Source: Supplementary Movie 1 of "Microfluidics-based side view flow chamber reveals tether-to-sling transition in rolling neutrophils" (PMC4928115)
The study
The authors built a silicone (PDMS) chip sealed with a cover glass, so that cells on the vertical side walls of its channels can be seen in profile, and used it to study how mouse neutrophils interact with a selectin-coated surface under flow.

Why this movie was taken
It is a low-magnification overview of the chamber in use. Neutrophils enriched from wild-type mouse bone marrow (over 70% neutrophils, the rest mainly monocytes) are perfused through parallel channels, each 45 µm wide and 50 µm high, coated with P-selectin and blocked with casein. The text cites this movie for a wall shear stress of 6–10 dyn/cm². The image appears to be transmitted light (brightfield, probably 20x), with no fluorescent marker shown. Cells at the side walls are seen from the side; cells on the cover glass are seen from below. It is a single panel with a printed clock from 0.0 to 17.6 s, 100 frames, about 0.18 s apart. Scale bar 45 µm. Flow direction is not marked in the frames.

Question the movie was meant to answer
How do neutrophils behave at the coated channel surfaces under flow?

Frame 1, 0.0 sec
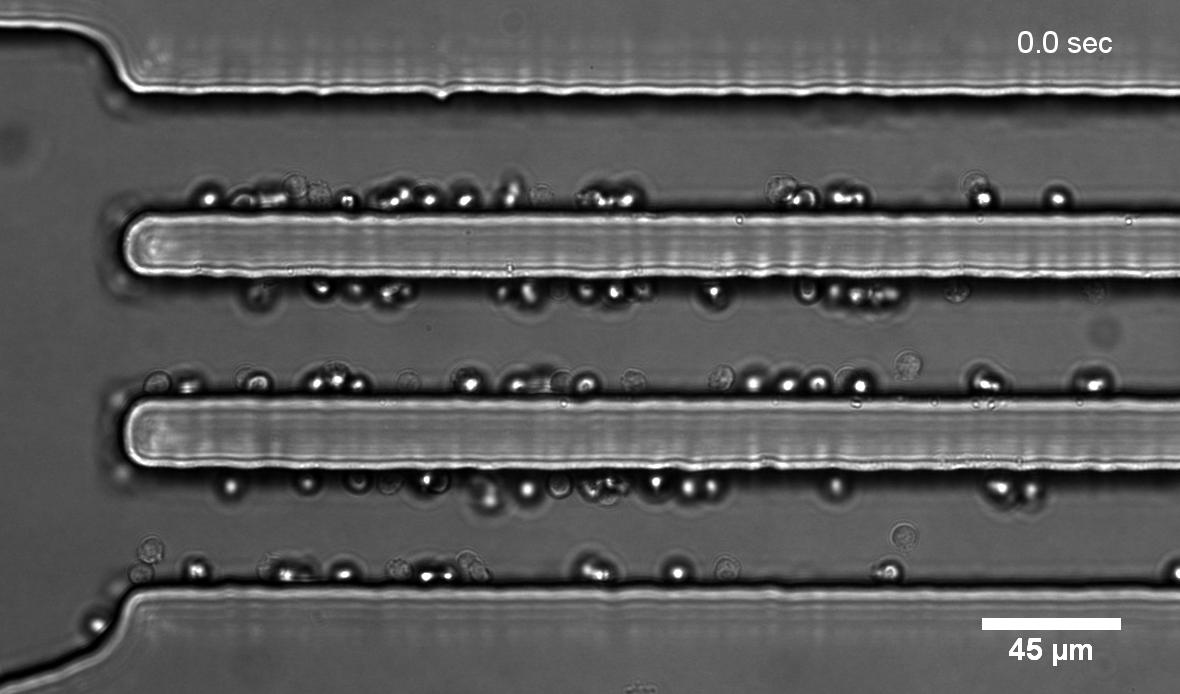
Neutrophils leave the blood by first being caught on the walls of inflamed venules, and this chamber isolates that step. Activated endothelium displays P-selectin; here P-selectin coats the channel walls, and casein limits nonspecific sticking. In other work, PSGL-1 on neutrophil microvilli binds P-selectin through bonds that form and break within fractions of a second to seconds. Flow pushes the cell forward while new bonds form at its front and old ones fail at its rear, so it rolls slowly instead of being swept away. Most monocytes also carry PSGL-1, so some of these cells may be monocytes. The test is whether cells roll, stop or detach under 6–10 dyn/cm², a high load for these bonds.

Many cells have already been captured, or are at least at the walls: dozens line the two dividing walls and the lowest side wall in profile, singly and in short rows, while mid-channel is nearly empty. They remain roughly round and about 8–9 µm across, with no obvious spreading. Sharper, granular cells probably lie at a different depth, perhaps near the cover glass. Cells crowd toward the channel mouths, and the uppermost wall is bare, suggesting uneven delivery or coating. One frame cannot distinguish rolling from arrest.

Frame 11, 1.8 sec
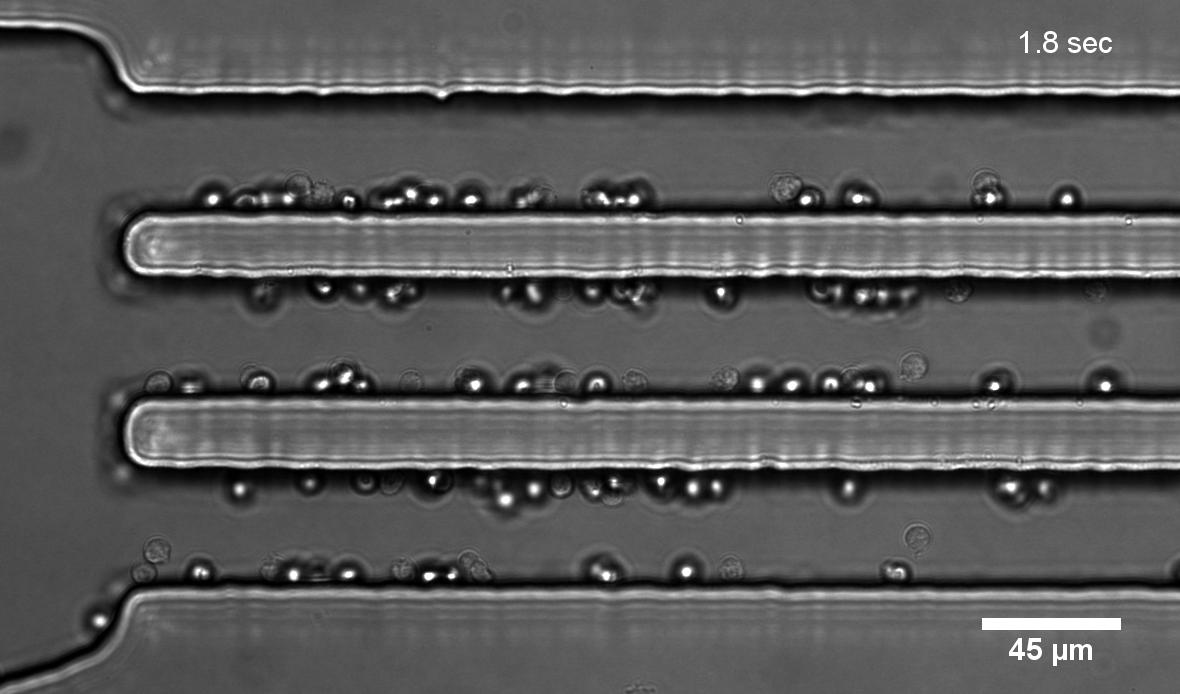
The attached cells are mostly rolling rather than arrested, creeping from the channel mouths into the channels, which shows the flow direction. Over 1.8 s many move only about 1–4 µm, less than half a cell diameter, or roughly 0.5–2 µm/s. At the stated shear, an unbound cell beside the wall should travel on the order of a millimetre per second, so adhesion must be carrying almost all the drag. Probably PSGL-1–P-selectin bonds fail at the rear as new ones form in front, though rotation itself is not resolved yet and sliding isn't excluded.

Speeds differ, and crowding makes some cells climb past others. One cell projecting from the lower divider advances about 7 µm, mostly in the first half second, then slows. On the middle-channel side of the upper divider, another swings outward over the cell just ahead from about 0.7 s and is coming down beyond it by 1.8 s, about 8 µm along. A cell raised over its neighbour stands in faster flow with fewer wall bonds, so it probably pivots forward until fresh wall bonds brake it. Sharper, granular cells also creep, fitting adhesion to the coated cover glass. I see no clear detachment.

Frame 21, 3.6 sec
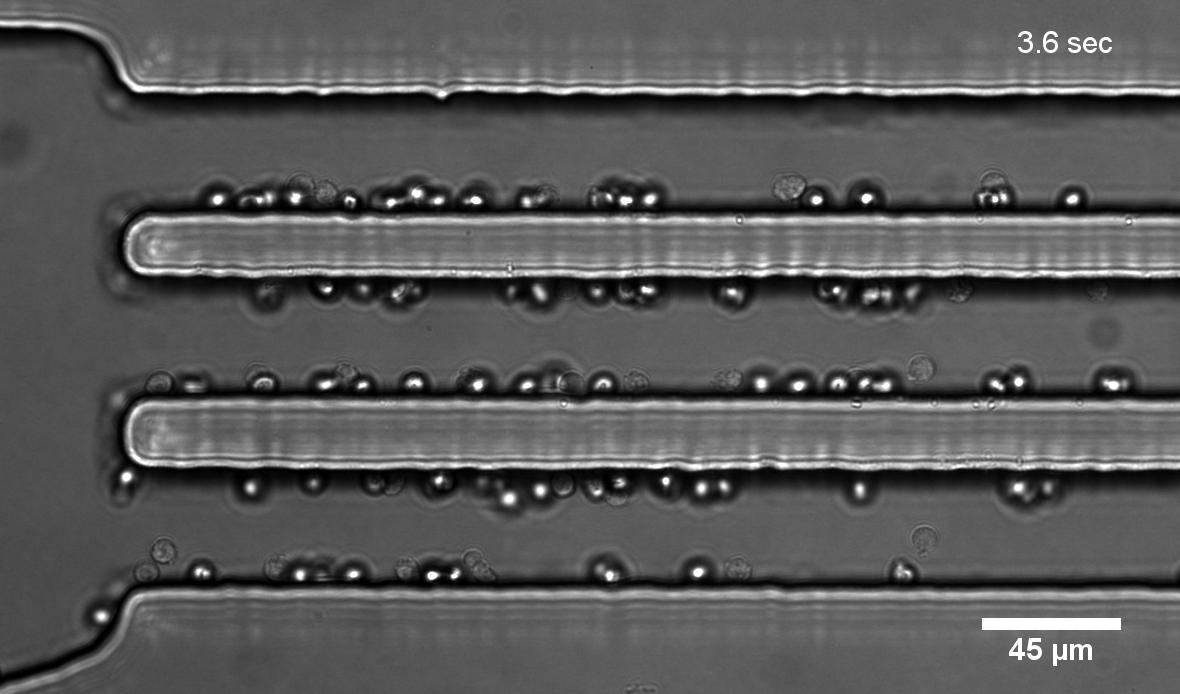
The wall now catches a new cell straight from the flow while those already bound keep rolling, so capture works under full shear. A cell sweeps in from upstream as a faint streak at 3.2 s, and by 3.4 s a cell sits on the lower divider's upstream tip, where it holds and edges around the corner. The flow divides at this tip, so the stream probably pressed the cell against the coating long enough for the first P-selectin bonds to form.

Elsewhere, pairs that look new are residents separating. Far down the lower divider's middle-channel side, two cells already overlapped at 0.0 s; one shifts behind the other and reappears just downstream by 3.0 s. A second overlapped pair beyond it also begins to show two cores by 3.6 s. Different speeds at different depths on the wall would produce this without any capture.

Most residents advance another 1–4 µm. One cell perched over its neighbours near the channel mouth is gone by 2.1 s, uncovering a granular cell, and a cell appears about 19 µm downstream in the same frame. Probably this is one cell: raised into faster flow with few wall bonds, it broke free and was recaptured within 0.2 s. Loss and an independent capture would look the same.

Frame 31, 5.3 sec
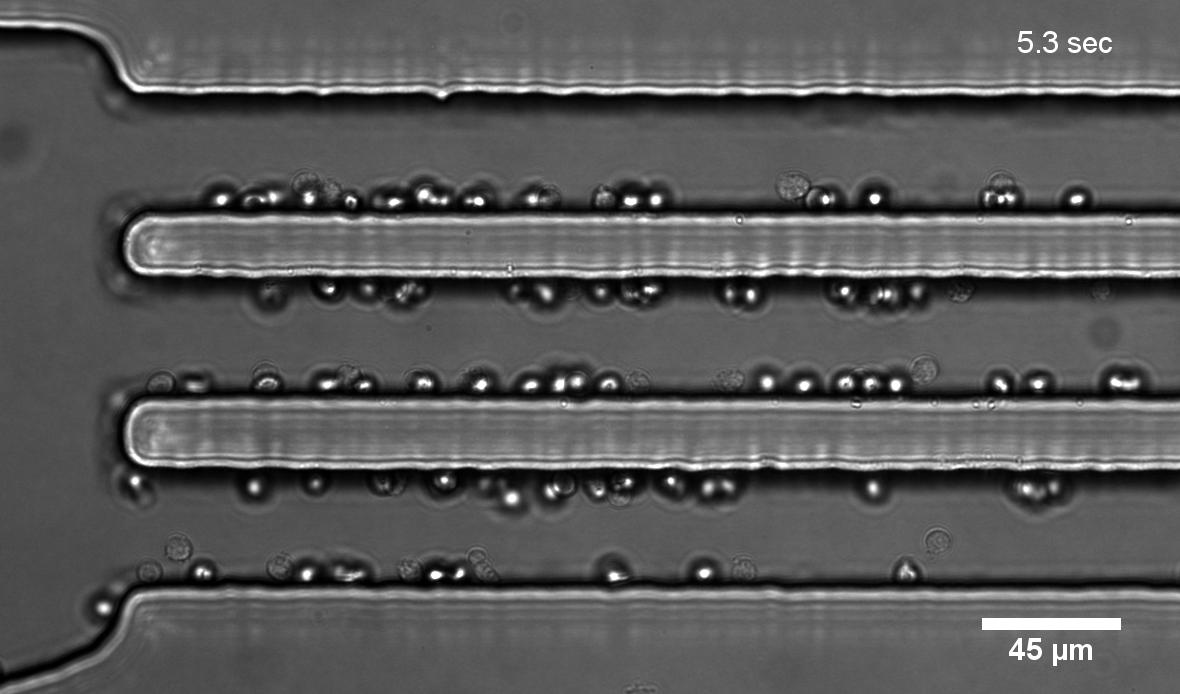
Adhesion is holding almost every cell while individual speeds diverge, so this interval shows uneven rolling more than capture or loss. Most wall cells advance about 1–4 µm, but on the lower dividing wall one member of a close pair moves about 6–7 µm while its neighbour manages about 1 µm, and the pair separates. Neighbours feel similar flow, so the difference probably lies in bond number, PSGL-1 display or local P-selectin density.

Flow matters too. In the lowest channel, two granular cells 12–15 µm from the side wall creep 4–5 µm, whereas similar cells close to side walls move about 0–1.5 µm. If they are on the glass, this fits weaker shear in the corners, where a cell may also touch two adhesive surfaces.

The cell at the upstream tip has held, advancing about 3 µm. Farther down that divider, an overlapping cell joins the row by 5.3 s, probably shifting around its neighbour. I see no clear detachment.

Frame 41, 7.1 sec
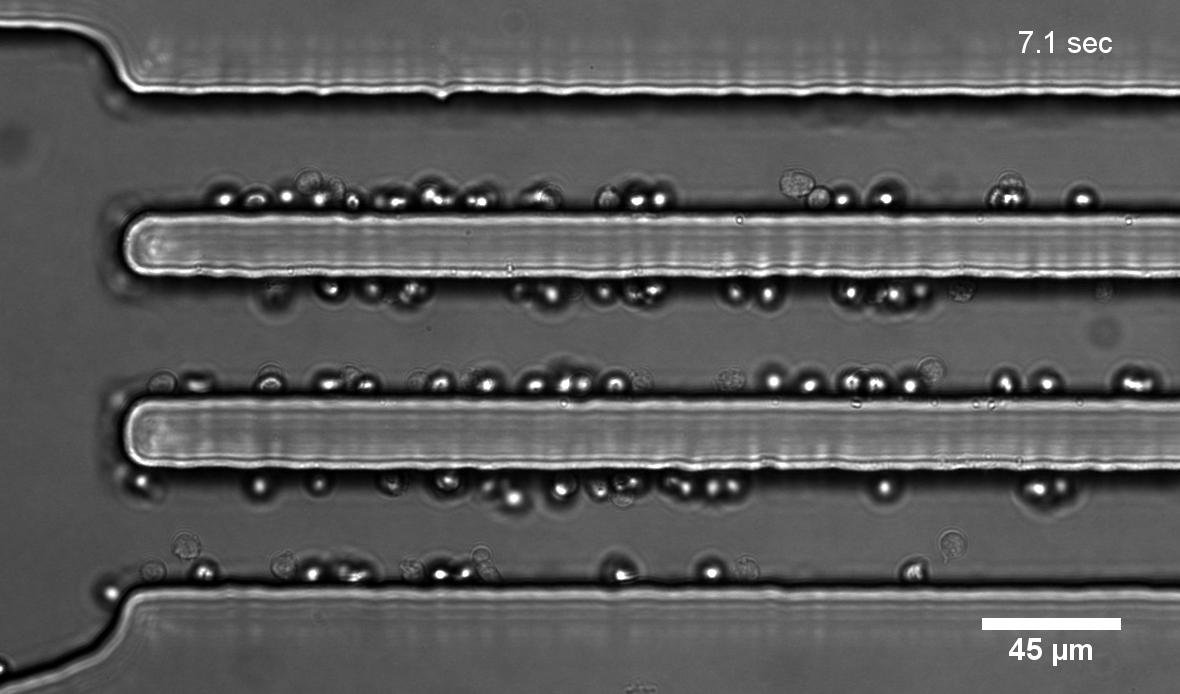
Neighbouring cells keep rolling at their own speeds, so clusters are loosening without cells leaving the wall. On the middle-channel side of the upper divider, one member of a close pair advances about 6 µm while the other covers about 2 µm. Across that divider, a cell moves ahead about 3–5 µm and uncovers a slower granular one behind it. Such separations suggest that each cell is held mainly by its own bonds to the surface, with any cell–cell contact too weak to lock the pair together. Overlapping cells could also lie at different depths on the wall and never have touched.

Adhesion also extends upstream: a cell on the curved inlet wall creeps about 5 µm toward the lowest channel, and another appears farther back at the field edge. Rolling along this wall may therefore help supply the channel, alongside capture from flow.

In the lowest channel, the leading granular cell away from the wall covers about 5 µm. A short projection that stood at its side in the first seconds now points rearward. Either the cell has turned and carried a surface protrusion back with it, or a membrane tether is being drawn out behind; this interval alone does not decide. I see no clear detachment.

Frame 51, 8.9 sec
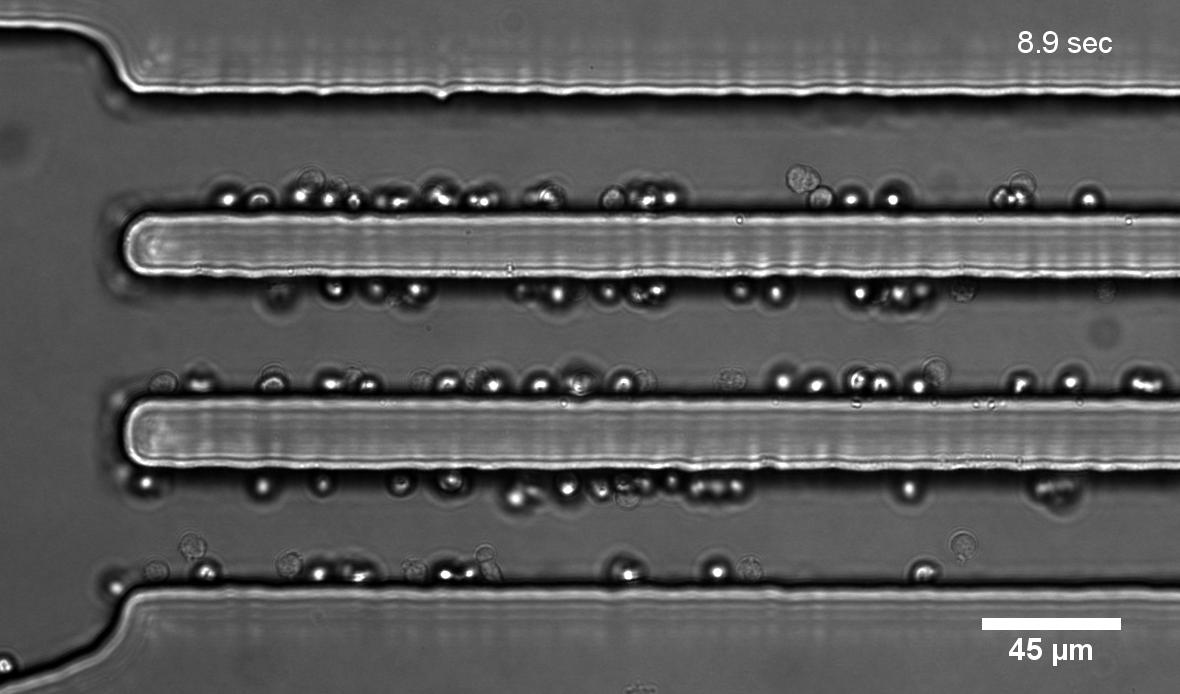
Adhesion still restrains nearly every cell, but individuals advance both in small steps and in brief bursts, as expected if bonds keep turning over under load. On the lowest-channel side of the lower divider, an isolated cell travels about 8 µm, gradually rather than in one jump, and speeds up after the first half second. Upstream of it, a cell runs up on the one ahead from 7.8 s and appears on its far side by 8.5 s, about 12 µm along, then almost stops. It probably slipped past its neighbour and was braked by new wall bonds. Across that divider, two well-separated cells advance about 5 and 8 µm, while many crowded cells upstream manage 1–4 µm. Crowding may slow cells by shielding them, but a lone cell on the upper divider moves only about 2 µm, so bond number or P-selectin density probably matters too.

The leading granular cell in the lowest channel gives evidence of true rotation. Its projection swings from the rear back to the side as the cell advances about 3 µm. A tether anchored behind should stay rearward, so this is probably a surface protrusion carried around by a rolling cell.

The cell entering from the upstream edge keeps creeping inward, supporting supply by rolling. I see no clear detachment.

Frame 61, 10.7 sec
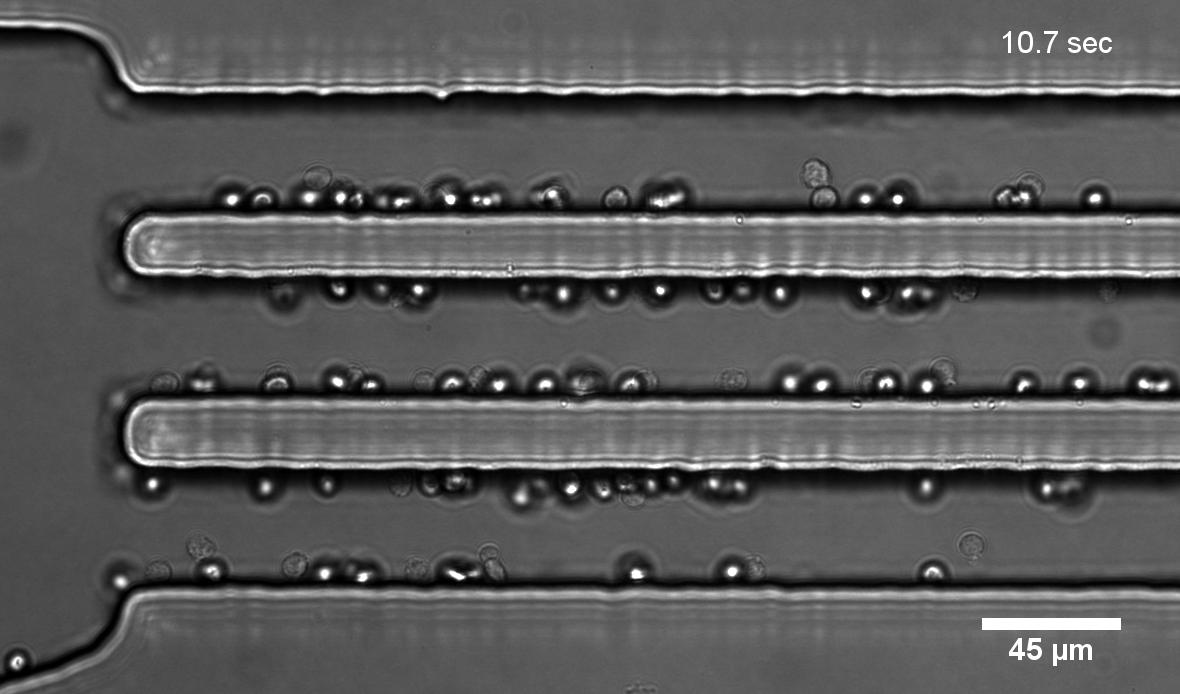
Firm rolling is now interrupted by rapid slips and one probable loss, as expected when a cell briefly runs out of load-bearing bonds. On the middle-channel side of the upper divider, one member of an overlapping pair lets go after 8.9 s. It is caught in motion, smeared along the flow about 17 µm downstream at 9.1 s, then brakes and by 9.6 s is only creeping, about 23 µm from its start. This sequence shows one cell released and recaptured, rather than a loss and an unrelated arrival. On the lowest-channel side of the lower divider, another cell slips about 8 µm between 9.4 and 10.1 s, uncovering a granular cell and slowing near its neighbour.

Across that divider, a cell beside its neighbour vanishes between 9.3 and 9.4 s, with no matching arrival downstream, leaving a granular cell at another depth visible where it had been. It probably detached. Free flow can remove a cell this fast: at 9.6 s an unbound cell crosses the middle channel as a faint streak spanning the whole field, about 385 µm, in one frame. That means at least 2 mm/s, roughly a thousand times faster than the rolling cells. Most others still advance about 1–6 µm, so adhesion remains dominant but not permanent.

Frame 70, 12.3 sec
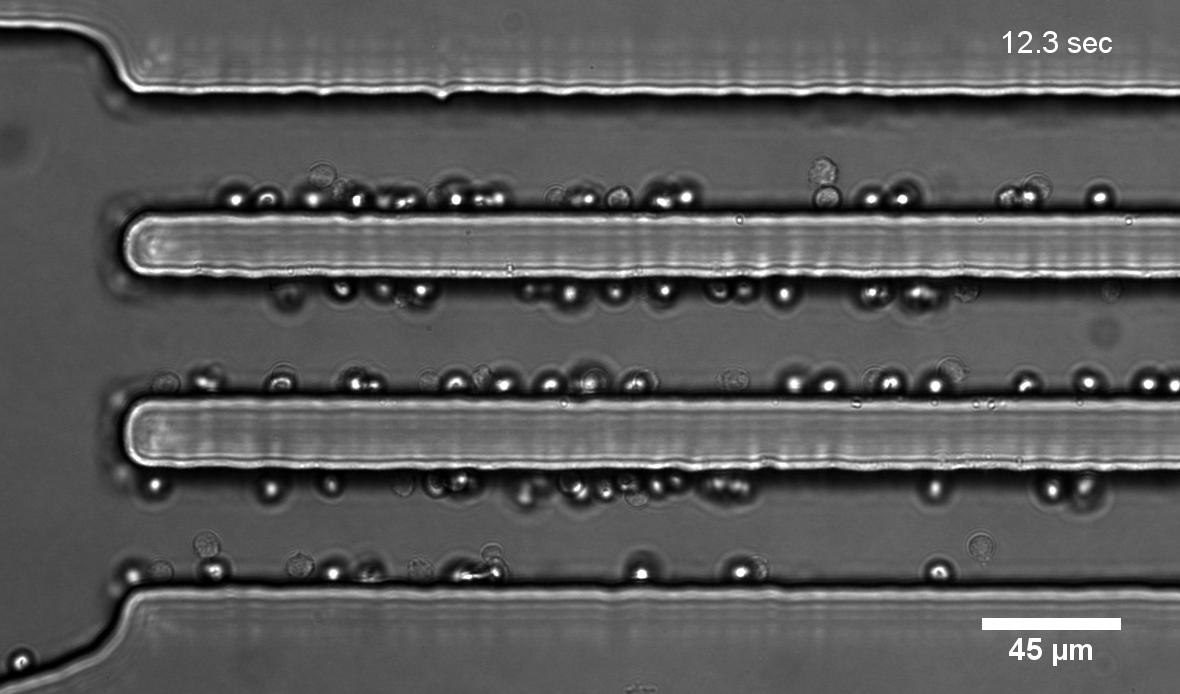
P-selectin adhesion still holds nearly every cell at 1–4 µm of advance, but brief slips followed by renewed braking show that rolling comes close to failure and recovers. On the lowest side wall, one cell appears to leave an overlapping group by 11.0 s, slipping about 8 µm. It stops beside granular cells already there and creeps only slightly afterward, so fresh wall bonds, contact with those cells, or both may have caught it. On the top-channel side of the upper divider, another stays nearly still until 11.7 s, then jumps about 9 µm by 12.1 s, uncovering a slower granular cell. Probably its few rear bonds failed before enough front bonds had formed.

Another cell near the start of the middle channel's lower wall accelerates late, covering about 6 µm and closing on its neighbour, while a pair farther downstream separates. The cell at the lowest channel's mouth creeps about 3 µm around the corner, supporting supply by rolling. I see no clear detachment.

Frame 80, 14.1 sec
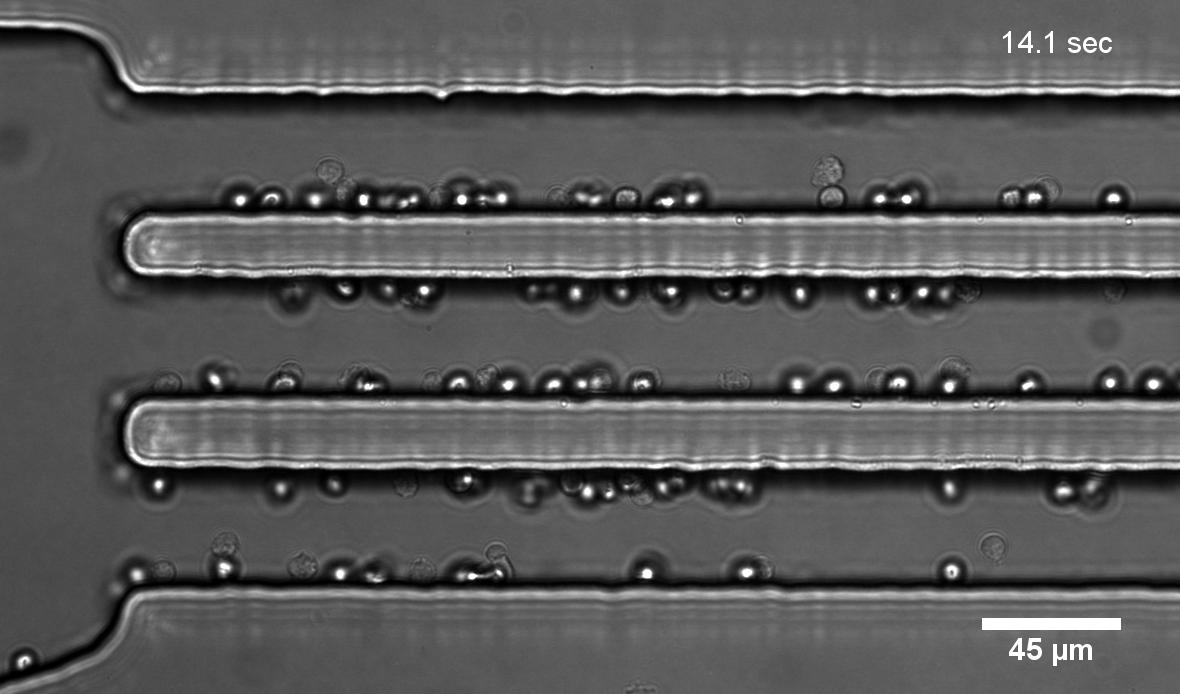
P-selectin adhesion holds nearly the whole population in continuous rolling, but one cell is lost. On the lowest-channel side of the lower divider, the cell that slipped about 8 µm and caught up with its neighbour some three seconds ago vanishes between 13.2 and 13.4 s. The neighbour it overlapped is left unchanged and nothing new appears downstream, so it most probably detached and was swept out of view between frames. A cell that has just slipped and sits against another may have had little time or wall area to rebuild its bonds.

Most cells advance about 1–5 µm. The fastest clear mover, far down the middle channel's lower wall, covers about 7 µm gradually: it barely moves until 12.8 s, accelerates, then slows after 13.7 s. Its upstream and downstream neighbours advance only about 1–2 µm, so a change in flow is unlikely to explain the burst. More probably, its own bond number dipped and recovered, or it crossed a patch with less P-selectin.

Uneven rolling also reshuffles groups. On the middle-channel side of the upper divider, blended cells separate into distinct profiles, showing that contact does not lock them together.

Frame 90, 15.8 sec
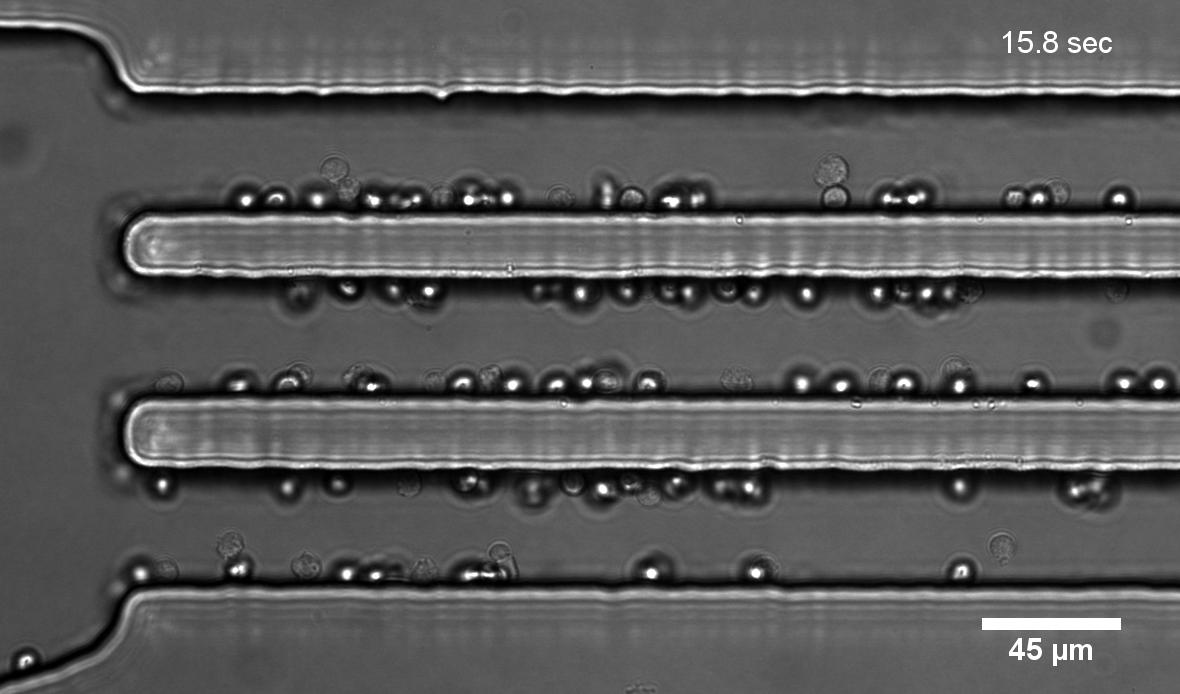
P-selectin bonds still keep nearly every cell rolling, mostly 1–4 µm this interval, but faster cells now meet slower ones. On the top-channel side of the upper divider, the rear member of a close pair catches the front one between 14.4 and 15.0 s. Together they form a taller, narrower profile that persists without release. Probably the rear cell rode partly over its neighbour, held by cell–cell contact, its own wall bonds, or both. Passing at another depth on the wall would look similar.

Near the start of the middle channel's lower wall, a cell advances about 8 µm, mostly before 15.0 s, then slows sharply. This gradual braking fits new bonds restoring the load balance. On the opposite wall, a cell pulls about 6 µm ahead of one it had overlapped, mainly after 14.6 s, so contacts still need not lock cells together. I see no clear capture or detachment.

